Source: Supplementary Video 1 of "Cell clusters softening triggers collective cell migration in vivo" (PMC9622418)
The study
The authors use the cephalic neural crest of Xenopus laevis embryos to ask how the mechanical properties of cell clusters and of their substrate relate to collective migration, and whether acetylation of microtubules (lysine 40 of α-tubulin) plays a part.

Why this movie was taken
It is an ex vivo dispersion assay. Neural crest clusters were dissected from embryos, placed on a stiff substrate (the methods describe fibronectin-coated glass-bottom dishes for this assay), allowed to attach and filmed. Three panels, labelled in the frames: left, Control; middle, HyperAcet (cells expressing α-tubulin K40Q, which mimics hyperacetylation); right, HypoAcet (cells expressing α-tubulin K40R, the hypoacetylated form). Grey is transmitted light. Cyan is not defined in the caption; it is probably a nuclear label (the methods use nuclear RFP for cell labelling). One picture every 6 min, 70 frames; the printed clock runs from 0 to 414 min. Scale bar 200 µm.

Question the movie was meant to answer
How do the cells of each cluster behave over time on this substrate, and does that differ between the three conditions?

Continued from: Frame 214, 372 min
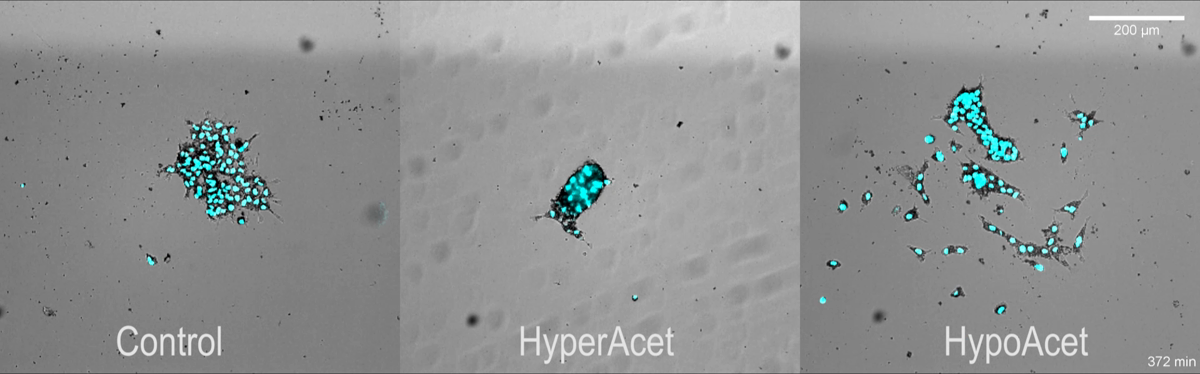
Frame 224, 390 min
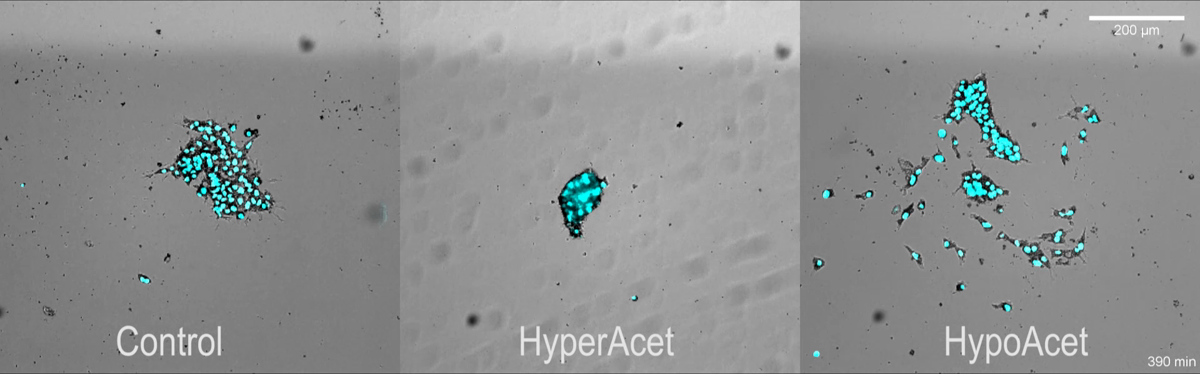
HyperAcet cells give up both prongs to tissue contraction, so their latest advance is undone without a cell escaping. The shorter prong lets go by 378 min, removing the arch. The longer one keeps a fine tip through 384 min, then withdraws it into a blunt end by 390 min. Adhesion thus yields one anchor at a time, while cell-cell contacts hold. The body shortens and broadens, and its core stays blurred, probably stacked. A labelled cell protrudes on the opposite flank but remains attached.

HypoAcet cells keep dispersing. The middle chain, linked at 372 min, loosens into short groups and separate cells. The small group that lay apart at 0 min, intact until now, strings out and sheds a cell by 390 min. The lower block instead loses its extended tail and compacts, so contraction still gathers cells that keep their contacts.

Control cells hold together as one spread group, though the gap in its lower flank opens outward by 378 min and the border becomes lobed. At an upper corner a rounded, dark, labelled cell lies off the edge by 378 min, near the tip of a stretched neighbour; its granular look suggests a damaged or dying cell more than a migrating one. The rounded cell at the lower rim hardly moves and touches the rim by 390 min. The escaped cell moves roughly 45 µm farther away.

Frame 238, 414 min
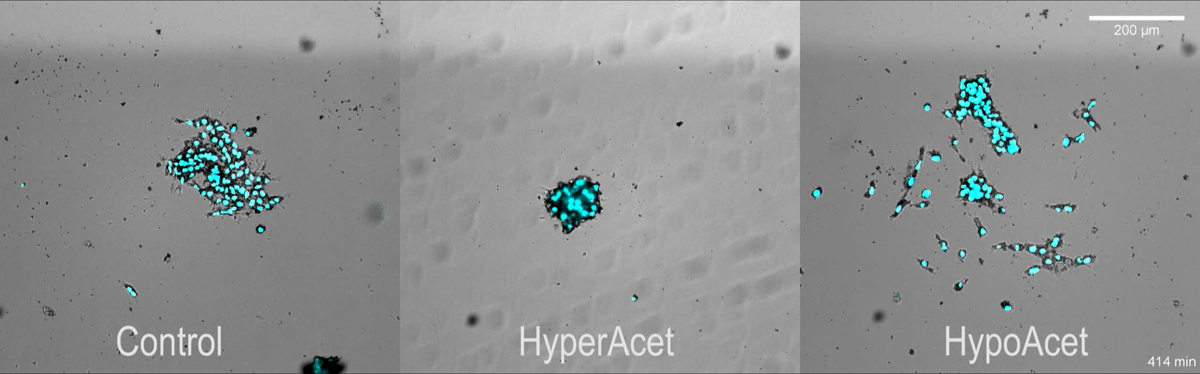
HyperAcet cells end as one cohesive mass, because tissue contraction pulls in the last prong while contacts hold. The blunt prong shortens from 396 to 408 min and merges almost completely, leaving a compact cluster about 140 by 120 µm, covering roughly two-thirds of its starting area. Core nuclei look more distinct, yet the dark body still suggests stacking. Fine protrusions renew on one flank by 414 min, so these cells can still probe fibronectin.

Control cells stay joined in a lobed, spread group. The rounded cell at the lower rim jumps about 35 µm clear by 396 min and then shifts irregularly without protrusions, so it was probably resting there loosely rather than crawling out. The first escaped cell elongates and moves about 35 µm farther. A clump entering the field at 414 min did not come from this group.

HypoAcet cells remain scattered as spindles and loose chains; two outlying cells meet by 408–414 min, and both dense blocks stay compact.

K40R dispersed most and K40Q least, which fits acetylation opposing dispersal. One cluster per condition, of unequal starting size, cannot prove this, and another control cluster filmed for the same study scatters about as widely by 414 min. The low dispersal of HyperAcet is thus better supported than any gain from K40R.

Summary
Neural crest clusters balance integrin-based traction on fibronectin against cadherin contacts and actomyosin tension; microtubule acetylation may tune this balance. All three clusters begin attached and largely cohesive.

HypoAcet cells yield first. A cleft opens by 12 min along a small gap already present at 0 min, the loose end fragments between 72 and 132 min, and spindle-shaped cells and small groups surround the sheet by 246 min. Contacts also re-form: the cleft is partly re-bridged by 36 min, cells pass between groups (120–180 min), and an internal hole nearly closes at 246 min. It then reopens, breaks to the outside by 282 min, and the sheet splits by 360 min.

HyperAcet cells do reach out, forming two prongs with a tensed arch between them (66–132 min), but contraction repeatedly pulls them back. The covered area rises from about 20,000 to 24,000 µm² at 144 min, then falls to 12,000–13,000 µm². One cell breaks free by 252 min and rejoins by about 300 min. The cluster ends compact and probably multilayered.

Control cells mostly reshape while extending longer protrusions. One stray rejoins by 48 min. Another cell breaks off by 306 min and migrates away, and the group spreads by about half, to 34,000 µm², without scattering. Two round labelled cells near it late on look damaged or loosely resting.

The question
The movie answers it partly. The behaviours clearly differ: HypoAcet cells disperse early and extensively (132, 246 and 414 min), Control cells loosen late and lose one migrating cell (306 and 414 min), and HyperAcet cells protrude but remain one cluster (132 and 414 min).

The two sides of the comparison are not equally strong. In a companion movie of mixed clusters, hyperacetylated cells also stay behind while control cells leave, which supports K40Q holding cells back, probably through each cell itself. Another control cluster from the same study, however, goes from 2 to 31 separate groups of labelled nuclei in 414 min, about as many as HypoAcet here (6 to 29), against 2 to 5 for this Control. This Control may simply be slow: premigratory crest explants, which have not yet switched from E- to N-cadherin, do not disperse (PMC4552721). A gain in dispersal from K40R is therefore not shown. There is one cluster per condition, HypoAcet began larger, looser and with a detached group, and HyperAcet began probably stacked. Stiffness, contractility, adhesion and acetylation were not measured here, so softening remains an inference, and no soft substrate is shown.

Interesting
1. HyperAcet cells anchor and pull, yet usually lose grip before losing neighbours. Their limit may be excess tension or weak adhesion rather than lack of protrusion. The sequence is clear, the cause uncertain. Traction microscopy with paxillin imaging, plus mild ROCK inhibition, could separate these.

2. Separation is reversible in all three conditions: strays rejoin in Control (48 min), HypoAcet (36, 246 and 276 min) and HyperAcet (300 min). C3a co-attraction, which returns strays to control clusters (PMC3272547), is a better-founded candidate than simply weak contact inhibition. I am confident of the rejoining, not of its cause, and the HyperAcet cell lacked clear nuclear signal. Blocking C3aR in the same assay, with membrane and cadherin labels and tubulin expression confirmed, would test this.

3. HypoAcet dispersal is uneven: the initially loose end scatters while dense pieces compact (318–414 min), and the four-cell group apart at 0 min stays together until about 384 min. Local packing may set whether traction or cohesion wins, though dissection damage could also explain it. The pattern is clear, the cause a guess. Size-matched, micropatterned clusters of defined density, with laser ablation of contacts to measure recoil, would test it.

